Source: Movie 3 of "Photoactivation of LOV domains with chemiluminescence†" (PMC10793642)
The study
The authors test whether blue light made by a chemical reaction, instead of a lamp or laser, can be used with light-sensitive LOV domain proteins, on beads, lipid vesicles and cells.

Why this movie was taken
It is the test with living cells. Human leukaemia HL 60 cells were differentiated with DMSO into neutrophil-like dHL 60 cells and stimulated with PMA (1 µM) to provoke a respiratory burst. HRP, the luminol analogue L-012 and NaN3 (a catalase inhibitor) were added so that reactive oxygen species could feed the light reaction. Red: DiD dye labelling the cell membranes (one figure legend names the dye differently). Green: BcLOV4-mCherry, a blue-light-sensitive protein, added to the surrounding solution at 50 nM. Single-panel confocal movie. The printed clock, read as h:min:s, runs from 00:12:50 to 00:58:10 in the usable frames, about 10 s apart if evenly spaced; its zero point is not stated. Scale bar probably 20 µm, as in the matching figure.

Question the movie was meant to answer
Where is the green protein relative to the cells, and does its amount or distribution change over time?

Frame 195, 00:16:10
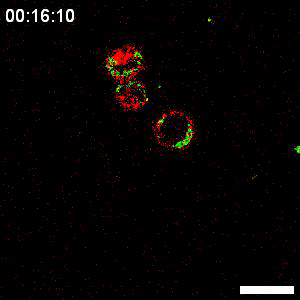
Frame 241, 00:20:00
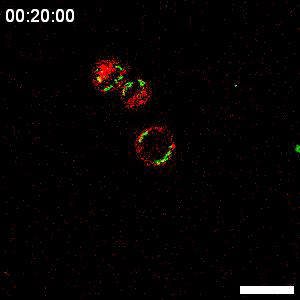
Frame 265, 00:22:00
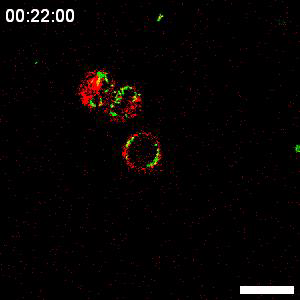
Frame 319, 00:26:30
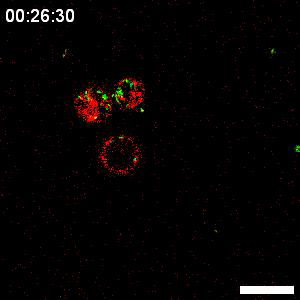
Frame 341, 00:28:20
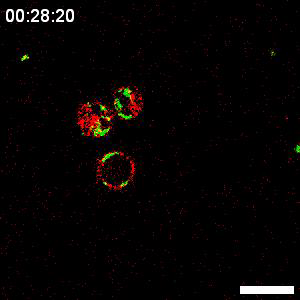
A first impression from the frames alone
BcLOV4 favours the contact-facing side of both cells as the pair turns. Frames: the partner carries BcLOV4 mainly in its upper half when the other cell is above it (00:16:10, 00:20:00), on its left when that cell is to the left (00:25:40, 00:28:20), and along its lower side when it is below (00:49:00). The DiD-dense cell likewise often has arcs on the side toward the partner, including an upper bar that persists from about 00:32, while much of its DiD-only membrane lies on the far side. This near mirror arrangement about the contact is not described in the notes. Inference: two rigidly joined cells may simply carry early patches round. The narrow cleft might also concentrate peroxide, HRP product or emitted light, or contact might expose anionic lipid or trap clusters. It is a bias, because patches elsewhere and the later mass over dense DiD are clear exceptions.

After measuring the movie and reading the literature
In one cell, light-protein patches leave the contact
In one touching pair of neutrophil-like cells, a light-activated protein often sat on the sides facing each other, but in one of the two cells the patches later turned away from the contact together with that cell's membrane-dye pattern, while in the other cell this could not be tested.

The deciding experiment, many pairs with z-stacks and lipid, peroxide or light sensors, cannot be done here. Everything below rests on one pair and one single cell; the main test can be read in one of the two paired cells.

The reader saw BcLOV4-mCherry on facing sides of two touching dHL 60 cells. I tracked the cells. The bias exists but is uneven. In the DiD-dense cell, A, the contact rim carries more green than the far rim in 6 of 6 windows (0.14 versus 0.03, rising to 0.36 versus 0.04). In the partner, P, this is clear in 4 of 6 windows and gone for frames 461-605. Whole-cell halves are less secure: a 3-pixel centre error abolishes A's bias.

Does contact hold the protein? If so, green should follow the contact axis; if the cell carries it, green should follow the cell's own DiD pattern. In P, green steps follow red (r = 0.56, rank 0.75) more than the axis (r = 0.18, rank 0.25), nearer red in 19 of 28 steps. The result persists when red is counted only where there is no green (0.57 versus 0.18). Late in the film, frames 541-715, P's green turned 154 degrees and red 135 while the axis turned 22. An earlier r of 0.89 had left out a mismatching step and is withdrawn as the headline.

Several measurements went against this reading. Within the reader's frames the advantage is modest (14 of 21 steps) and vanishes under one centre offset (10 versus 11). Angle scatter to contact and to the red pole is almost equal there (21 and 19 degrees). A is nearer the axis than its red in 15 of 28 steps, and its contact rim kept loading. Stepwise green jumps suggest focus or tilt changes.

The single cell is as one-sided as the pair (78% of green in its best half; 77% and 84% in the pair), initially away from the pair. Laser-lit cells look patchy too. So asymmetry does not require contact, at least in these cells.

I conclude, at about 60%, that P's patches were carried by P and not held by the contact. For A, contact and cell body cannot be separated. Early contact-made patches that are later carried remain possible. Rolling in the plane, lipid preference and cause are inferred, not shown.

The paper shows the pair in Fig. 6b but measures only whole-cell intensity; S20 and S23-S25 add nothing on position. The nearest opened idea is T-cell poles that form before contact (PMC2965768). What is left as new is one cell's behaviour, so interest is low.

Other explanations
1. The cleft continually concentrates peroxide, HRP product or light and holds BcLOV4 there (about 12%). For: A's contact rim, 6 of 6 windows; A's green no closer to its red than to the axis. Against: P loses the rim bias for frames 461-605 while joined; S is equally one-sided; laser-lit cells are also patchy (by eye). Local light and peroxide were not imaged.
2. Contact exposed anionic lipid or trapped clusters early, and the cell then carried the patches (about 13%). For: P's first green lies toward the junction (0.38 R, frames 101-185). Against: S starts one-sided on the side away from the pair. The rolling test does not exclude this.
3. Section, focus, display or centre effect, including new loading or out-of-plane tilt that looks like in-plane turning (about 15%). For: stepwise green jumps (A over 2-fold near 371-375, 1.8-fold at 555; S about 6-fold near 321-325); centre sensitivity. Against: A's rim contrast of about 5- to 20-fold; red co-rotation in P survives masking by green.

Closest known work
Nearest by subject: PMC10793642 (source, opened), the same cells and movie, whole-cell recruitment only.
Nearest by idea: PMC2965768 (opened at passages), T-cell poles carrying Gag that form first and then make the cell contact. Same: a pole may face the contact without being made by it. Differs: polarised migrating T cells, viral protein, many cells, molecular tests.
PMC9308134 (opened at passages): intracellular BcLOV4-mCherry recruitment in single cells, anionic charge rather than curvature thought to govern binding; no contacts.
PMC2671458 (not opened; title and opening in search): flotillin domains gather in the neutrophil uropod.
Left as new: only that externally added BcLOV4 on 1 cell of 1 dHL 60 pair turned with the cell's DiD pattern away from the contact.

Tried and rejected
Repeated frames: none. Contact half versus far half as sole measure: too centre-dependent. Long-lag profile alignment: ambiguous in A. Step test with quality filter: flattering, because it dropped 1 of 28 P steps and 4 of 28 A steps; rerun without dropping, with red masked by green, opposite centre offsets and random jitter. Pre-green dark core facing the contact (0.16-0.18 R in A, 0.20-0.31 R in P, frames 1-90): cells overlap and are blurred then, so not used as support. The core's direction predicts green no better than the contact does (SD 44 versus 21 in P, 79 versus 66 in A, frames 186-605). S's turning cannot be tracked reliably in red.

